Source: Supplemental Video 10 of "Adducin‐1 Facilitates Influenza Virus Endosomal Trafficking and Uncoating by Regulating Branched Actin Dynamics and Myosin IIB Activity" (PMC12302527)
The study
The authors knock out ADD1, an actin-capping protein, in cultured pig kidney PK-15 cells and ask what it does in the early steps of influenza A virus infection and in the organisation of the actin cytoskeleton.

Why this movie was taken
It follows actin over time in living cells exposed to virus; a companion movie shows cells without virus. The cells express GFP-lifeact (green, labels F-actin). The virus, HuB/H1N1 at MOI 50, is labelled with the dye R18 (red). Virus was added on ice for 1 h and washed, then the cells were imaged at 37 °C on a high-content system. Top row: wild-type (WT); bottom row: ADD1 knockout (ADD1-KO). Boxes a and b in the left panels are enlarged on the right. Frames are 3 min apart for about 2.5 h; the printed clock appears to read h:min:s, from 00:00:00 to 02:26:00 in the last usable frame. No scale bar is given.

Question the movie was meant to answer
How does F-actin behave over time in virus-exposed cells, and does this differ between cells with and without ADD1?

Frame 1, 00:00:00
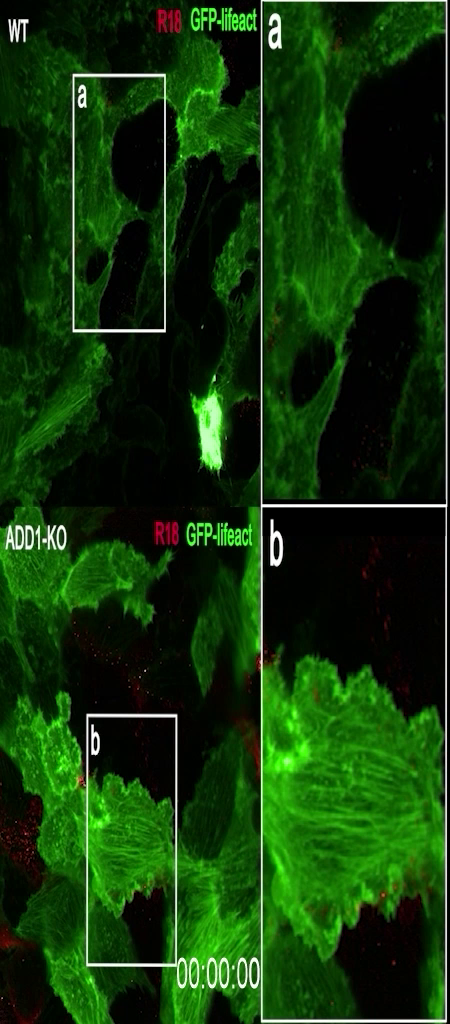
These kidney epithelial cells have just been released from the cold: virus could bind their surface on ice, but endocytosis was largely blocked, and warming to 37 °C lets both uptake and actin turnover resume. Influenza HA binds sialic acids, and the virus is then taken up by clathrin-mediated endocytosis or macropinocytosis, with cortical actin acting as both barrier and force generator. In other work, adducin caps the fast-growing barbed ends of filaments and links them to spectrin beneath the membrane. Its loss could therefore change filament growth and cortical stability, which this comparison probes.

At time zero, the WT cells form a spread, gapped sheet with a fine actin meshwork, edge cables around the gaps and some stress fibres. The boxed ADD1-KO cell carries dense, roughly parallel stress fibres across its body, a lobed margin edged with short spikes, and an actin-rich patch beside its neighbour. These features precede most warm-phase uptake, so they may reflect genotype, cold or cell-to-cell variation. Lifeact expression varies widely, so brightness alone cannot rank F-actin content. R18 puncta are sparse in WT and more evident in the KO field, largely where lifeact is weak, probably on poorly expressing cells; entry cannot be judged yet.

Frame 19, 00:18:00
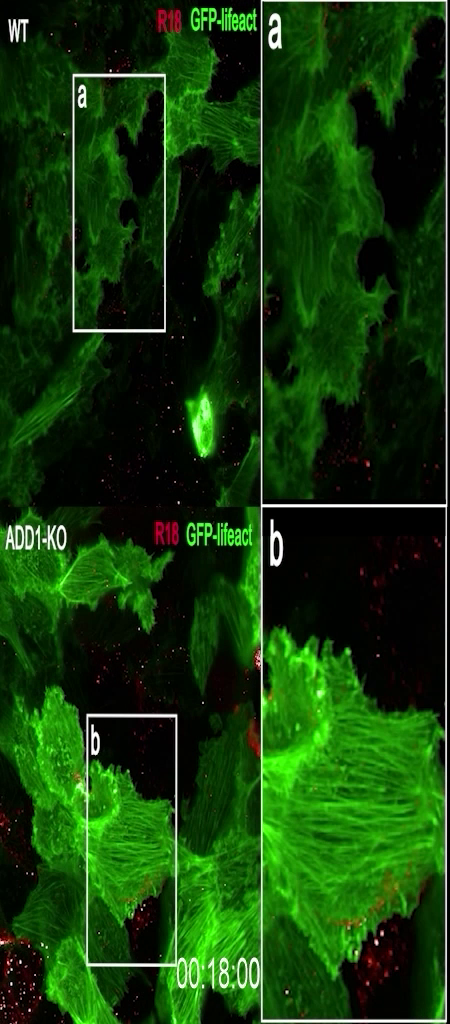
The WT cells switch from tensed, concave edges to active spreading as actin turnover recovers in the warmth. The boxed cell keeps its smooth, cable-lined border for about 9 min. By 12 min it pushes broad, spiky lobes into the gaps; by 18 min these bridge the lower gap, pinching off a small round opening, while another small gap shrinks to under half its size. This probably reflects Arp2/3-driven lamellipodia with filopodia-like bundles replacing contractile edge cables. Rewarming alone could trigger it. In the companion movie without virus, WT margins also change fastest early on, so virus need not be the cause, although that movie's temperature history is not given.

The boxed ADD1-KO cell advances far less. It keeps its lobed margin, and its stress fibres become better aligned, from about a fifth to a third of the lifeact-positive area in the box. The actin patch beside its neighbour resolves into a rounded, actin-rimmed domain, perhaps a cell overlap or ruffle. In breast cancer cells, ADD1 depletion suppressed EGF-induced lamellipodia (PMC6757057), so weaker spreading could reflect genotype, but one cell cannot show it.

R18 puncta become more evident in both genotypes, including along the KO cell's lower margin. Clustering, uptake, fusion-linked dequenching or focus could explain this, so it does not yet show entry.

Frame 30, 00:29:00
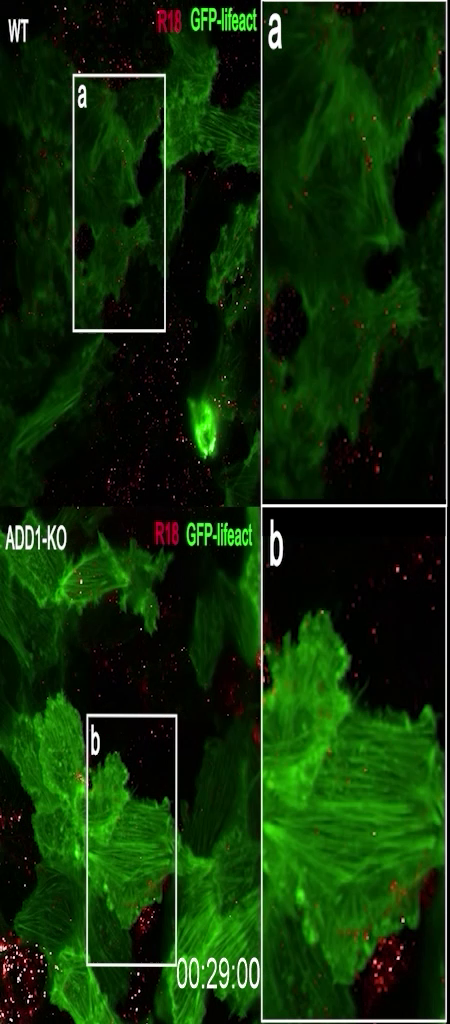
The WT cells move from broad spreading toward re-tensioning. By 24 to 27 min the boxed margin carries thick actin bundles along a straighter edge, suggesting myosin-driven contraction behind the lamellipodium, while a cell above extends into the gap and narrows it. The older small gap at the sheet's other side closes, but a rounded lifeact-poor area opens beside it from about 21 min and nearly doubles by 29 min. It holds R18 puncta, so it may be a weakly expressing cell being uncovered rather than bare substrate.

In the ADD1-KO box, the rounded domain lengthens into a spiky lobe and loses its bright rim, which favours a separate cell overlapping its neighbour over a ruffle. The spiky corner beside it withdraws, leaving thin, probable retraction fibres, yet the stress fibres persist. Protrusion therefore continues without ADD1, so the earlier contrast in spreading may be partly cell-to-cell variation.

R18 puncta now lie over lifeact-positive cell bodies in both genotypes, consistent with uptake, though surface virus cannot be excluded.

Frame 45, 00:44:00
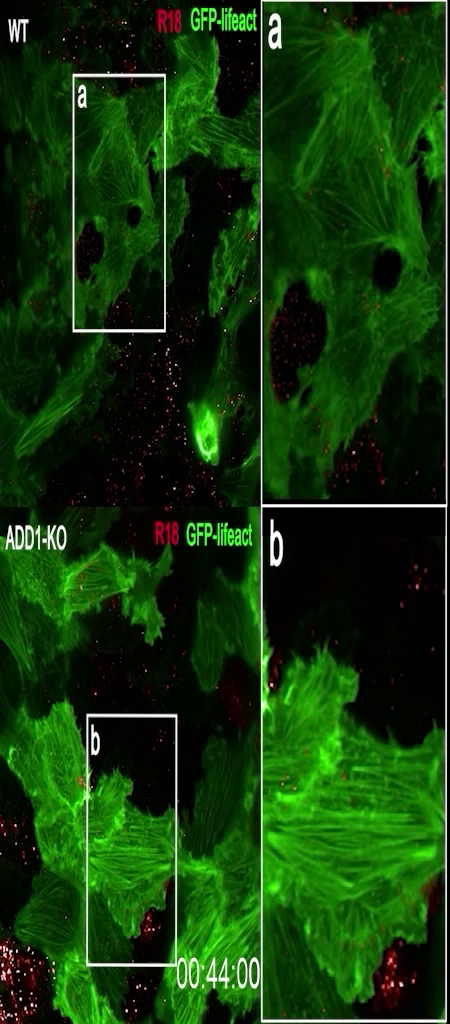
The WT sheet now closes one gap and builds contractile bundles. Neighbouring cells narrow the large gap beside the boxed cell steadily, leaving only small slits by 44 min. From about 39 min the boxed cell shows stress fibres fanning toward its gap-facing border, strengthening the case for myosin tension, though focus shifts exaggerate their sharpness. The rounded small gap persists, while the lifeact-poor, R18-bearing area doubles, probably as surrounding lifeact-positive cells pull back.

In the ADD1-KO box, the lobe stays broad and rounded until about 39 min, then retracts into a narrower, spiky form. The adjacent free margin of the main cell bows inward between anchored corners, as expected when stress fibres pull on fixed adhesions. Its opposite margin meanwhile pushes out as a pointed front toward an R18-rich, lifeact-poor neighbour, so one KO cell retracts on one side and advances on the other. The bright actin band at the cell border is present again, so its earlier loss was weak evidence for overlap; the lobe's differently oriented bundles support a separate cell better.

Both genotypes therefore build tension. R18 visibility varies between frames, leaving uptake unresolved.

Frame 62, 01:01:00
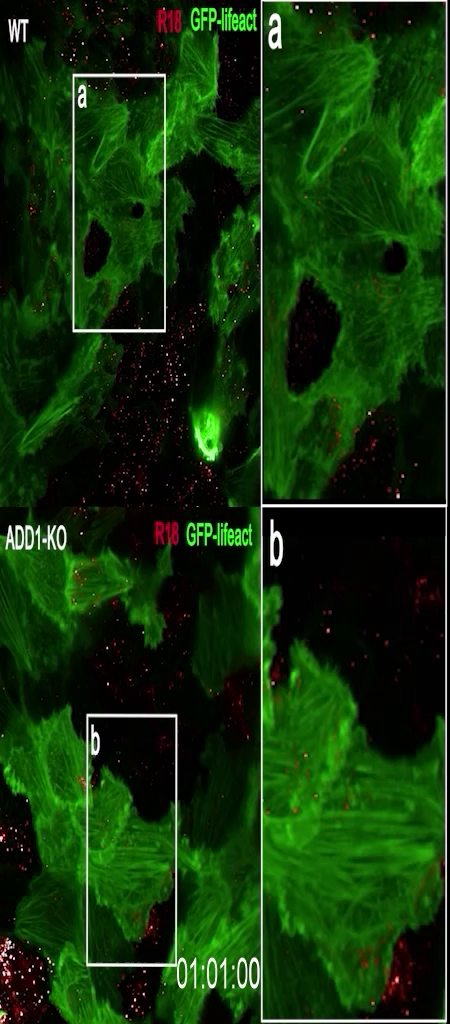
The WT sheet now consolidates more than it spreads. The remaining slits beside the boxed cell disappear as a brighter neighbour comes to abut or overlap it. The lifeact-poor area stops enlarging and holds its size while changing from a ragged oval to a smoother teardrop, so its borders are remodelling without net retreat. In the cell above, thick bundles draw into a narrow loop, probably through myosin-driven bundling. The small round gap shrinks to about half its 49-min area, with a lifeact-dim band appearing beside it, as if a thin sheet of neighbouring cell is moving in.

The ADD1-KO lobe reverses its retraction and broadens again. Its actin-rich border stays recognisable across the main cell's fibres, strengthening the overlapping-cell reading. The main cell's central stress fibres persist for the whole interval; their softness at 55 and 61 min is mainly focus. Thus, protrusion and retraction cycle without ADD1 while contractile bundles remain.

Several R18 puncta lie over the lobe from about 52 min, and others gather toward one side of a strongly lifeact-positive KO cell outside the box. This is consistent with virus retained or internalised there, but not proof of entry.

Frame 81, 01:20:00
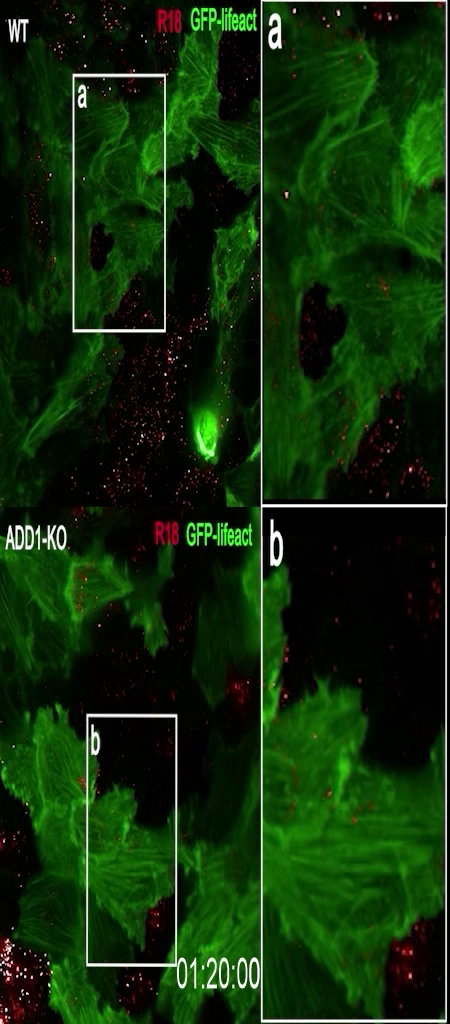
The WT cells slowly close openings in their sheet. The small round gap keeps shrinking but is not yet filled: a small actin-poor core remains at 80 min, at one end of the dim band that now stretches beside it. No bright actin ring appears around it, so crawling or overlapping neighbours are a likelier cause than a purse-string. The lifeact-poor, R18-bearing area loses about a quarter of its area as an actin-positive lobe indents its side. The tight bundle loop above opens into longer, wavy bundles, suggesting locally relaxed or redistributed tension. A few R18 puncta begin to gather over one WT cell from about 66 min, their visibility varying with focus.

The ADD1-KO lobe extends a pointed tip at 64 to 70 min, then retracts to a rounded, spiky front by 74 min and ends blunt. Its actin-rich border and the main cell's stress fibres persist, although soft focus hides how much of the fibre array remains.

R18 puncta form a loose, curved row within the lobe from about 70 min, and stay gathered in the KO cell outside the box. Endosomal transport could do this, although surface virus remains possible.

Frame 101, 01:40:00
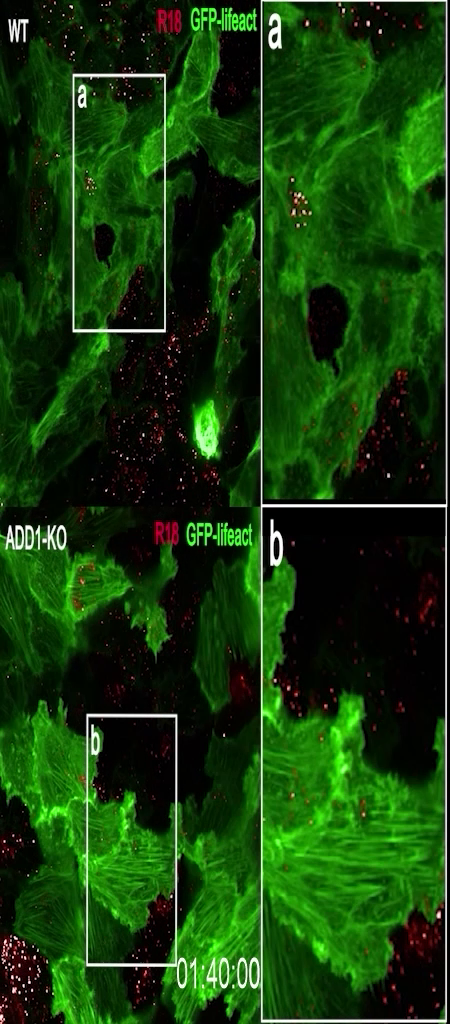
The WT cells gather R18 signal at one spot. Where only a few puncta lay at about 80 min, a compact group builds to about seven by 90 min and a dozen or more by 100 min, over a lifeact-positive cell. Endosomal clustering would fit, but so would an R18-laden, weakly expressing cell sliding beneath, or fusion-linked dequenching. F-actin shows no matching ring or patch. The lifeact-poor area loses its notch and narrows to a smooth teardrop. The small round gap now loses its dark core and flattens into a dim slit by 97 to 100 min, so closure is gradual rather than a snap.

The ADD1-KO lobe concentrates actin along its border with the main cell. Sharper focus from 87 min exaggerates the early change, but the border keeps changing afterwards, drawing out into a narrow, actin-rich projection by 97 to 100 min as the rest of the lobe's front recedes. This is probably ruffling or folding of an overlapping edge. The main cell keeps its central stress fibres, but fibres beside the seam begin to give way to mottled actin, and its pointed opposite margin retracts. The lobe's R18 row disperses, weakening the case for directed transport there, while R18 stays gathered in the KO cell outside the box.

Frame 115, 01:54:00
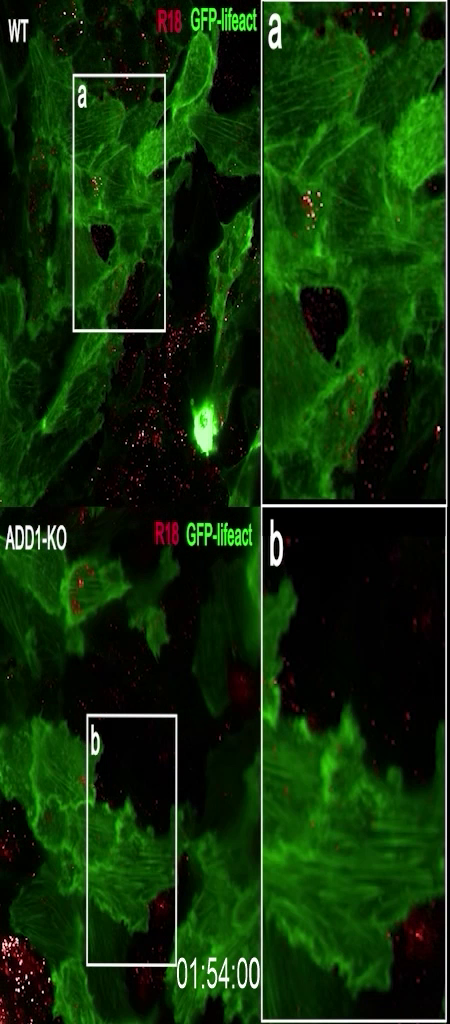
The WT cells keep the gathered R18 signal together while their sheet remodels around it. The group stays compact for the full 14 min, shifting slightly and rearranging, so it is a lasting structure rather than a chance crossing of puncta. A lifeact-dim oval develops beside it, which suits either a perinuclear endosomal cluster next to a nucleus or virus on a weakly expressing cell being uncovered; still no actin ring or patch forms around the puncta. The lifeact-poor area stops shrinking at about 106 min and changes shape more than size, its teardrop turning into a blunt wedge as its upper end broadens. The dim slit left by the small gap fills further, and the bright neighbour extends a rounded end farther over the sheet.

The ADD1-KO projection narrows from a broad ruffle to a spiky point by 109 to 114 min, while its actin-rich border persists, consistent with retraction of a folded or overlapping edge. The main cell's central stress fibres remain, but beside the seam they are replaced by a mottled patch that is clear even in the sharp image at 108 min, so part of the array is being dismantled. Softness at 107 and 114 min, like the field-wide R18 surge at 109 min, reflects focus or signal level.

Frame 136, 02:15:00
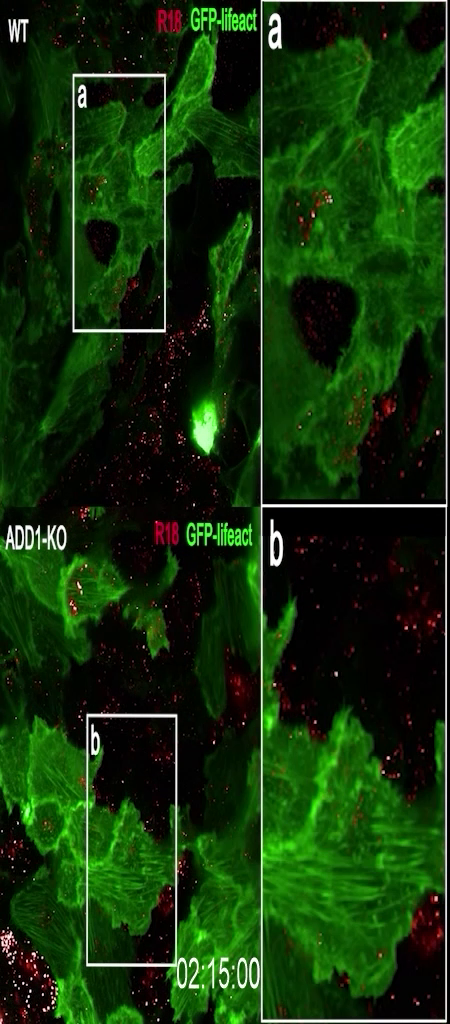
The ADD1-KO cells refill the bay beside the seam, showing that protrusion still restarts two hours after warming without ADD1. The narrow, spiky projection widens by about 118 min, and by 129 to 135 min a broad, finely toothed triangle fills the space between the seam and the main cell's margin, probably through renewed branched-actin growth. The actin-rich border becomes a thinner, straighter seam running from the tip toward the main cell's stress fibres. It separates the triangle from the lobe, whereas no bright border separates the triangle from the main cell, so the main cell itself is probably re-extending along its neighbour. Its stress fibres are lost from this zone, where short bundles and actin spots remain, and persist in the rest of the cell.

The WT sheet opens further around the lifeact-poor area, which nearly doubles as it grows from a wedge into a wider, rounded triangle, probably as bordering cells retract or are pulled apart. The gathered R18 group loosens at about 120 min around and within the growing lifeact-dim oval, then becomes an elongated cluster, still without an actin ring.

R18 puncta also cluster over the KO triangle from about 125 min and remain clumped in the KO cell outside the box, so clustering is not WT-specific; entry remains unproven.

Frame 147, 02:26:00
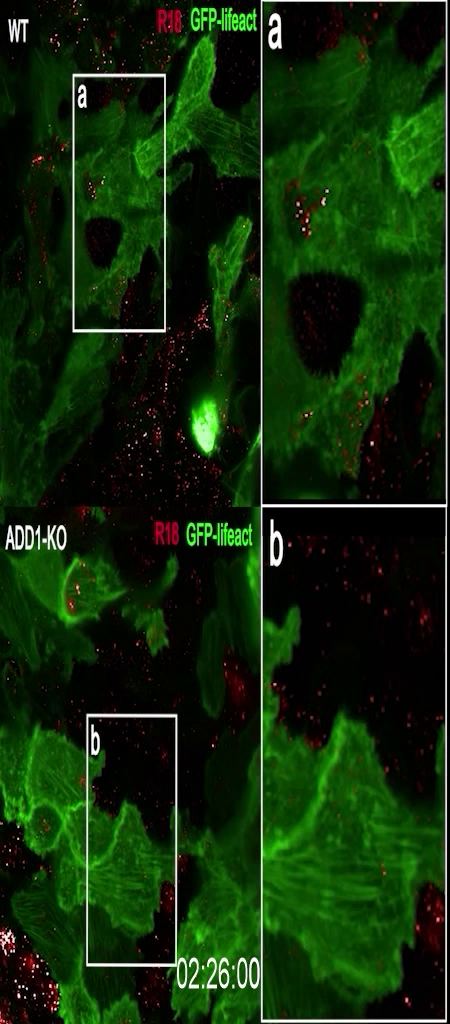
The ADD1-KO cells consolidate the seam instead of starting another protrusion cycle. The uneven, beaded border at 135 min extends toward the stress fibres by 137 to 139 min and becomes a smooth, continuous curved band by 140 to 146 min, while the triangle beside it largely holds its shape. Actomyosin probably aligns along a junction or overlapping edge between the two cells. The main cell keeps central stress fibres, but they remain absent from the triangle, so this cell has lost part of its ordered array while a long actin band formed at its border.

The WT lifeact-poor area keeps enlarging, by about a third in 11 min, so retraction around it has not slowed. The R18 group remains together as about a dozen puncta beside the lifeact-dim oval, still without an actin ring; softer WT fibres at 146 min fit focus rather than disassembly.

Overall, both genotypes remodel their edges. The boxed KO cell is distinguished by an ordered stress-fibre array, but this shrinks over the movie rather than staying fixed. In the companion movie without virus, a KO cell also holds ordered fibres throughout and a WT cell carries a thick fibre fan, so neither feature needs virus. One boxed region per genotype cannot establish an ADD1 or virus effect.

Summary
Warming releases these kidney epithelial cells from the cold block on actin turnover and endocytosis. Protrusion, probably Arp2/3-driven, pushes edges outward, while actomyosin bundles pull on adhesions and borders.

WT cells begin with a fine actin meshwork, some stress fibres and cable-lined gaps. From about 12 min they spread into the gaps, then build thicker bundles from about 24 min; lifeact-positive cells go from about half of the box to 85% by 100 min. The large gap beside the boxed cell closes by about 61 min and a small round one gradually fills by about 100 min. A lifeact-poor, R18-bearing area opens, shrinks until about 106 min, then widens to the end.

The boxed ADD1-KO cell carries parallel stress fibres that become better ordered in the first 20 min. Later the array shrinks to about half, lost mainly beside the neighbouring lobe, while a triangle of cell, probably its own edge, refills the bay there. The border between lobe and main cell becomes a continuous actin band by 140 to 146 min.

R18 puncta become more evident over both genotypes and gather in single cells of each: a KO cell outside the box from about 52 min and a WT cell from about 66 min. No actin ring surrounds the WT group. Lifeact and R18 alone do not establish virus entry.

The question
The movie answers this partly. In virus-exposed cells, F-actin keeps remodelling for 146 min in both genotypes. The clearest difference is early: WT margins change about twice as much as KO margins during the first 50 min (roughly 7% against 3% of the box per 3 min), then both settle to 2 to 3%. The KO cell holds a more ordered stress-fibre array, but not a frozen one. The authors describe F-actin dynamics in KO cells as seemingly inhibited. Early edge movement fits that; later edge movement and the loss of fibres beside the seam do not show it. In their movie without virus, WT margins also change more than KO margins, especially early, and both genotypes carry stress fibres, so none of this need be a response to virus. The boxes differ in free edge, density, lifeact level and focus, and one region per genotype cannot establish an ADD1 effect.

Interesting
1. R18 puncta accumulate most where lifeact is weak, in both genotypes; over the weak-lifeact part of the WT field they rise from almost none to a plateau by about 61 min. Strong lifeact expression might reduce virus binding or uptake, or bright actin might mask R18. The pattern is fairly clear, its cause uncertain. Separate-channel quantification per cell, with a membrane marker and another actin probe, would test this.

2. R18 gathers and persists for more than an hour in one WT and one KO cell. The WT group lies beside a lifeact-dim oval that grows from about 108 min. It could be late-endosomal virus near a nucleus, transferred dye or virus on an underlying cell. Confidence in persistence is high, in location low. Nuclear and Rab7 labelling, z-stacks, acid washing and bafilomycin would help separate these.

3. The KO seam matures into a long actin band while stress fibres beside it disappear. Cells may shift tension from fibres spanning the cell to a junction or overlapping edge, even without ADD1. Confidence is moderate for the band and the fibre loss, low for a junction. E-cadherin and myosin imaging, blebbistatin and ADD1 re-expression would test the mechanism and whether ADD1 alters it.

